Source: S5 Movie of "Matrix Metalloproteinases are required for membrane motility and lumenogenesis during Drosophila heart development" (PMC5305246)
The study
The authors examine how the embryonic heart is built from cardioblasts, which are arranged in two bilateral rows, and test what the two fly matrix metalloproteinases, Mmp1 and Mmp2, do in it, using mutants, knockdown, overexpression and rescue.

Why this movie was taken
It is the wildtype reference for films of mutant and manipulated embryos. A live embryo is seen in dorsal view, posterior to the right, in a single panel. Green is tail-up-GFP, a nuclear marker used to see cardioblast nuclei. Red is Moesin-mCherry, an actin-binding protein driven by mef2-GAL4 (heart and body wall muscle cells), used to see cell edges and protrusions. Each frame is a projection of a confocal z-stack (20–30 µm deep, 1 µm steps), one per minute; the printed clock runs from 0 to 29 min. Scale bar 25 µm.

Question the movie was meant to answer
How do the cardioblast rows, and the cell edges facing the dorsal midline, behave over about half an hour in a wildtype embryo?

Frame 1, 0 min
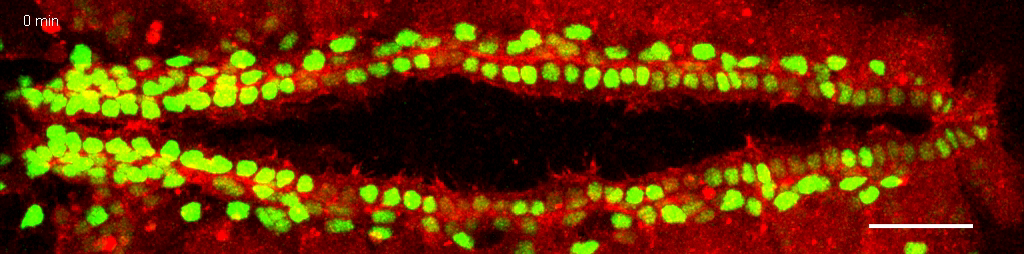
The embryonic fly heart is being built from two bilateral rows of cardioblasts that are migrating toward the dorsal midline, where they will meet and enclose a lumen. In embryos generally, they travel beneath the closing epidermis, keeping contact with their row neighbours while their leading edges extend actin-rich filopodia and lamellipodia toward the opposite row. The matrix metalloproteinases under study cleave extracellular matrix and surface proteins, so they could affect migration, leading-edge activity or lumen formation. This wildtype embryo sets the normal pace and protrusive behaviour for comparison.

Here the rows are aligned but unjoined. Tail-up-GFP marks a nearly single-file line of cardioblast nuclei on each side, plus cells lateral to it: scattered nuclei that are probably pericardial cells and, anteriorly, clusters several cells deep that probably include lymph gland precursors, since tail-up is expressed in all three tissues (PMC7928361). Brightness differences along the rows may reflect cardioblast subtype or depth. The rows nearly meet posteriorly and lie close anteriorly, but their leading edges remain roughly 25 µm apart mid-embryo, leaving a lens-shaped gap. That gap is dark because its tissue, probably including amnioserosa, lacks the mef2-driven reporter, so it need not be empty. Moesin-mCherry shows cardioblasts already protrusive: pointed, actin-rich extensions reach several micrometres into the gap from one row, while the facing edge looks smoother.

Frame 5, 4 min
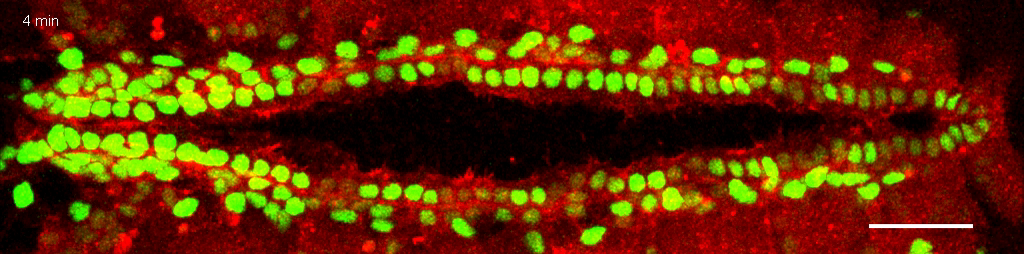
The two cardioblast rows are closing from both ends, with cell edges meeting well before the cell bodies. Near the posterior end, Moesin-rich margins from opposite sides bridge the midline by 2 min and the join broadens by 4 min, cutting off a small dark pocket behind it. Anteriorly, the slit between rows fills with Moesin signal, although the nuclei remain several micrometres apart. These are probably first leading-edge contacts, though in a projection overlap at different depths could look similar.

Mid-embryo, both rows advance and the gap shrinks by only a few micrometres, about 1 µm/min, so the cells move as coherent files. Their fine protrusions turn over faster: the prominent tuft on one row shrinks and re-forms within minutes, as expected of exploratory actin. At the anterior end, a nucleus jutting toward the midline at 1 min lies more nearly in line with its neighbours by 4 min, suggesting local cell packing is still being adjusted.

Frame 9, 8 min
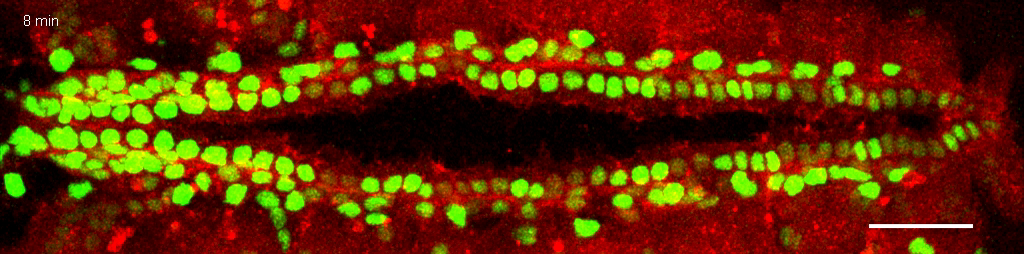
The rows are now zipping shut mainly from the posterior. Opposing Moesin-rich edges meet in successive places until the open gap's posterior limit has moved roughly 12–15 µm anteriorly in four minutes, several times faster than either row advances. The join is patchy: strands bridge the midline around small dark remnants, and the pocket behind them narrows but persists. This suggests that protrusions make scattered contacts first, with the spaces between them filling later. Nuclei here remain about 10 µm or more apart, so edge contact still precedes close apposition of the cell bodies.

Mid-embryo, both files keep converging but more slowly, at about 0.6 µm/min combined, retaining neighbour order, while short protrusions continue to come and go. The nuclei and the leading edges approach by the same 2 µm or so, so each cell keeps its lamella of fixed reach. Facing nuclei near the anterior tip approach by only about 1 µm. Individual nuclei still shift within a file: from 7 min one mid-embryo cardioblast sits about 1 µm ahead of its neighbours. This supports local repacking, though depth changes in the projection could contribute.

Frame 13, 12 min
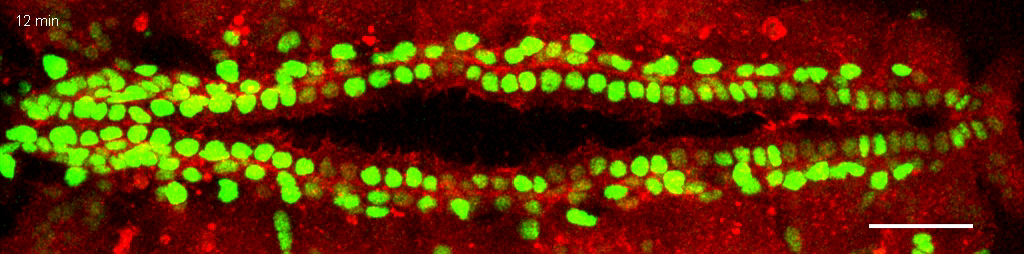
Zipping at the posterior has slowed: the open gap's posterior limit barely moves after its earlier fast advance. The cardioblasts there are instead consolidating contacts, with a bright Moesin-rich seam just behind that limit by 12 min, probably actin gathering where opposing leading edges touch. Small dark remnants and the rear pocket persist. Ahead of the limit, the margins approach each other and a narrow waist forms, so closure may again proceed by contacts that skip ahead rather than by a steadily moving zipper.

Mid-embryo, the files approach at about 0.4–0.5 µm/min combined, somewhat slower than before, and keep neighbour order. Fine protrusions now fringe both facing edges.

Anteriorly, facing nuclei draw just under 1 µm closer. Small offsets between neighbours persist, with single nuclei up to about 1.5 µm ahead of the line, so the file tolerates loose packing while it moves. Outlying tail-up-positive cells, of uncertain type, move 2–4 µm toward their file, so surrounding cells are being gathered in too.

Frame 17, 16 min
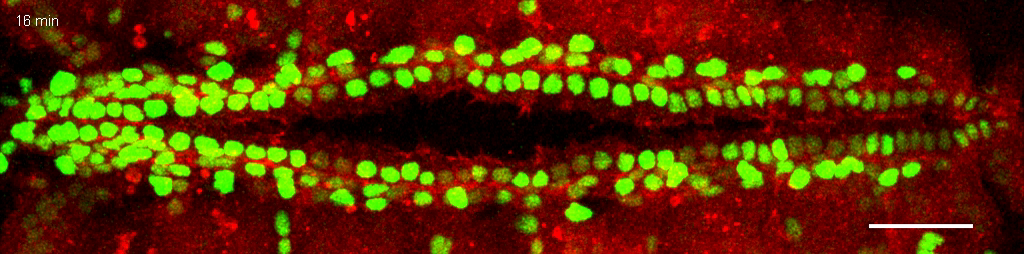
Posteriorly, closure now skips ahead. From 14 min Moesin-rich strands appear to bridge the narrow waist, leaving a thin dark slit behind them, so the wide gap ends roughly 25 µm further anteriorly although the old limit hardly moved. The bright seam there weakens after 12 min, so it marked transient actin enrichment at contact rather than a lasting structure.

Mid-embryo, cell bodies and leading edges advance together: opposing nuclei and the Moesin-rich margins both draw about 2 µm closer in four minutes. The margins thus keep leading the nuclei by about 6 µm, as expected if each cardioblast carries a lamella of stable reach while its fine protrusions turn over. On the trailing side of both files, between cardioblasts and outer cells, Moesin gathers into an increasingly distinct line about 3 µm behind the nuclei. This probably corresponds to the supracellular F-actin cable at the cardioblasts' trailing edge, which in other work turns back-and-forth steps into net forward movement (PMC13227416).

Anteriorly, the facing nuclei draw about 1 µm closer, and large outlying tail-up-positive cells on both sides move roughly another 3 µm inward, so the surrounding tissue continues to converge with the files.

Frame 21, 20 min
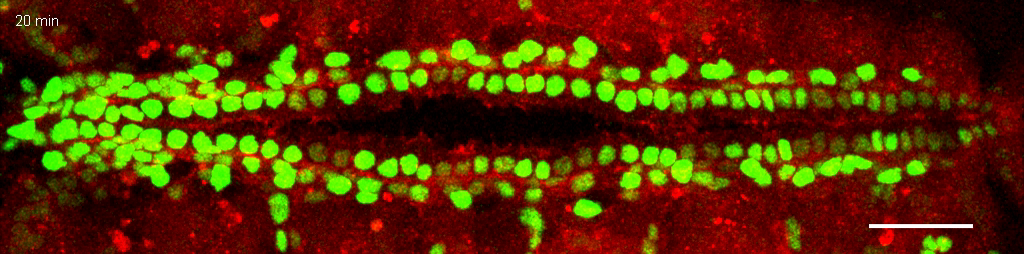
The cardioblasts are closing the wide gap from both ends, each limit moving about 10 µm toward the middle, while the files advance slightly faster. Mid-embryo, opposing nuclei draw about 2.5 µm closer in four minutes, against about 2 µm before, and the leading edges approach by a similar amount, so cell bodies and margins still travel together. Most of this comes from one file, so the sides need not advance in step. Neighbour order holds, and short Moesin-rich protrusions still fringe both margins.

Anteriorly, facing nuclei close by a further 1–2 µm, and from 18 min a patchy Moesin-rich band lies along the midline between the files just in front of the gap. It probably marks leading edges meeting and enriching actin, as at the earlier posterior seam, though stacked lamellae could look similar.

Posteriorly, the slit behind the waist mostly fills with Moesin signal and the rear pocket fades from view, supporting scattered contacts whose intervening spaces close later. Nuclei there stay about 10 µm apart, so sealing at the edges does not yet draw the cell bodies together.

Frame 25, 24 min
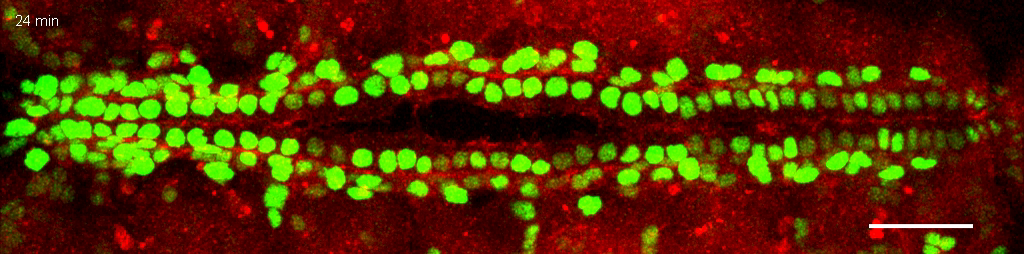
The cardioblasts are now closing the gap from its anterior end, where the leading edges of the two files converge while the posterior limit barely advances. Moesin-rich processes from opposite margins, already pointing at each other at 20 min, nearly meet at 21 min and form a strand across the gap that is broader by 24 min; the space anterior to it shrinks to a thin slit. The wide opening thus shortens from about 65 to 45 µm. Two protrusions meeting tip to tip and then thickening would explain this, though the strand could partly be overlap in depth.

Cell bodies follow steadily. Just anterior to the gap and mid-embryo, facing nuclei approach by about 2 µm, close to the recent pace, and the files straighten; at the anterior tip and posteriorly, where the rows are already close, they approach by under 1 µm. The Moesin band between the anterior files becomes a narrower, more continuous midline seam, supporting leading-edge contact there. One large outlying tail-up-positive cell moves about 3 µm inward and flattens along its file, probably as surrounding tissue packs against the heart.

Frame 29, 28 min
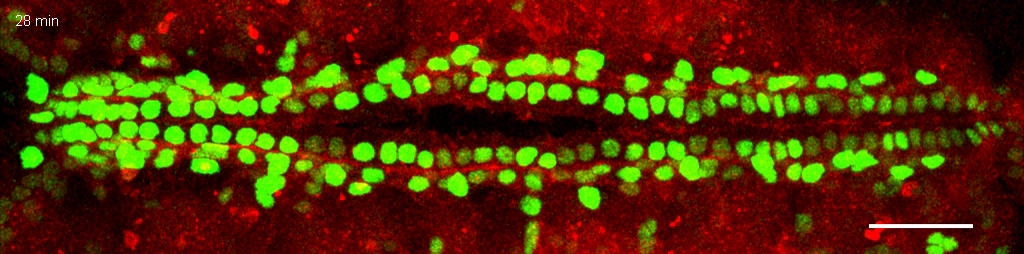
The cardioblast files now close the remaining gap mainly by moving together sideways. The wide opening stays about 40 µm long but thins by about 2 µm, while opposing nuclei draw about 2 µm closer. The matching distances show cell bodies carrying their leading edges inward with an unchanged reach of about 6 µm. The trailing-edge Moesin line is now continuous along much of both files, consistent with the cells moving as a linked row. Both facing margins remain ragged, so exploratory protrusion continues, and toward the rear of the opening they bulge toward each other. The strand widens into a Moesin-filled stretch of a few micrometres by 28 min and the slit anterior to it loses about half its area, so this bridge seals its surroundings gradually.

Facing nuclei also approach by somewhat under 1 µm anteriorly and posteriorly, so cell bodies still lag behind their joined edges there.

At the anterior tip, one large tail-up-positive cell leaves the field forward by 27 min and another elongates while the files hold their order; these are probably neighbouring cells rearranging. Tail-up-positive nuclei running laterally in repeated columns probably belong to alary muscles, which anchor the heart and whose founder cells express tail-up (PMC10822924).

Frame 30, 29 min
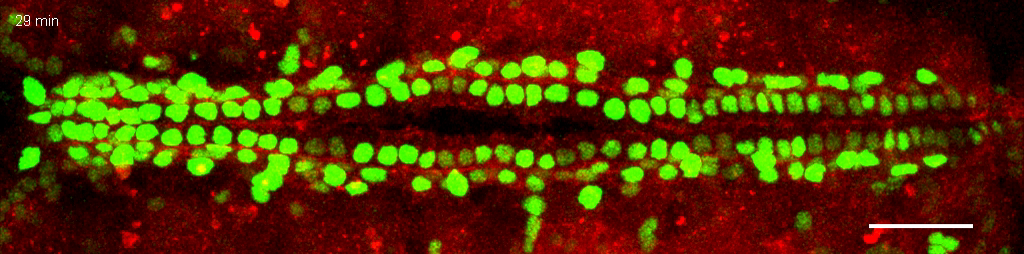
The cardioblast files barely advance in this last minute, opposing nuclei closing by a few tenths of a micrometre at most, so the heart tube is still unfinished. The leading edges do more: toward the rear of the opening, margins that had bulged toward each other now seem joined by a thin Moesin-rich bridge, leaving a larger and a smaller dark space. With no later frame this contact could be transient, or an overlap in depth. The opening persists between ragged, Moesin-rich margins, and a faint Moesin seam still joins the leading edges posteriorly while the nuclei there remain well apart.

Over the half hour, then, wildtype cardioblasts advance as ordered files, keep exploring with short-lived protrusions, and join their leading edges in patches from both ends before the cell bodies follow. The files also lengthen by about 8% along the axis without nuclei changing neighbours, probably because cells spread or flatten as they converge, though a change of tilt could contribute. Lumen formation, which requires further cell-shape change and a second, ventral contact, is not shown here.

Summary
The embryonic heart forms as two files of cardioblasts migrate to the dorsal midline, probing ahead with actin-rich protrusions. At 0 min the files nearly meet posteriorly and lie close anteriorly, but mid-embryo their leading edges are about 25 µm apart. Posterior edges then join in patches: the gap's limit advances quickly by 8 min, stalls by 12 min, and skips ahead at a narrow waist from 14 min. From 18 min a Moesin-rich band forms between the anterior files, and at 21–22 min processes from both sides form a strand across the gap's anterior part; another bridge appears at 29 min. Mid-embryo, opposing nuclei go from roughly 33 to 16 µm apart, about 1 µm/min combined at first and 0.4–0.65 µm/min afterwards, with neighbour order kept. Leading edges keep about 6 µm ahead of the nuclei throughout, and a Moesin-rich line sharpens along the trailing side. The mean, about 0.3 µm/min per file, is near the 0.38 µm/min reported elsewhere (PMC13227416). At 29 min a slit remains. Lumen formation, which in other work follows further cell-shape change and ventral contact, is not seen.

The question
In this wildtype embryo the cardioblast rows converge as continuous, ordered files, at a pace that varies with time and position. Their midline-facing edges stay ragged with short-lived, Moesin-rich protrusions, and edges apparently meet in patches from both ends before the cell bodies draw together. The movie answers clearly for row movement (compare 0, 16 and 29 min) and partly for edges. Protrusions are plain at 0 and 16 min, and apparent joining at 8, 16 and 24 min, but projection cannot separate contact from overlap in depth. One-minute intervals miss fast filopodia and cannot resolve the forward-and-backward steps of about 1.5 min reported elsewhere (PMC13227416). Completion is not shown, and one embryo cannot establish normal variation or protease function.

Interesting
1. Edge contacts skip ahead, leaving dark pockets that fill later. Cardioblasts may select particular partners, or contact may simply occur where the gap is narrowest. The pattern is fairly certain, true adhesion less so. Faster, unprojected imaging with an adhesion marker and subtype labels would test this.

2. One file moves about twice as far as the other mid-embryo (about 11–12 against 5 µm), and the outer cells on its side travel with it. It starts farther from the midline, about 20 against 15 µm, and the files end centred. Drift of the whole embryo is unlikely, because the midline near the posterior end shifts by less than 1 µm, but roll remains possible. The sides may be pulled unequally, or the farther one may have more slack to take up. Tracking both files against epidermal landmarks in several embryos, then laser-cutting tissue on one side, would distinguish these.

3. Tail-up-positive nuclei form lateral columns that become clearer from 8–16 min, while outer cells move inward with the files. The columns are probably alary muscles, whose founders express tail-up (PMC10822924), and the outer cells pericardial or, anteriorly, lymph gland precursors, perhaps mechanically coupled to cardioblasts. The movement is well supported, the identities less so. Cell-type markers and selective ablation would test both.

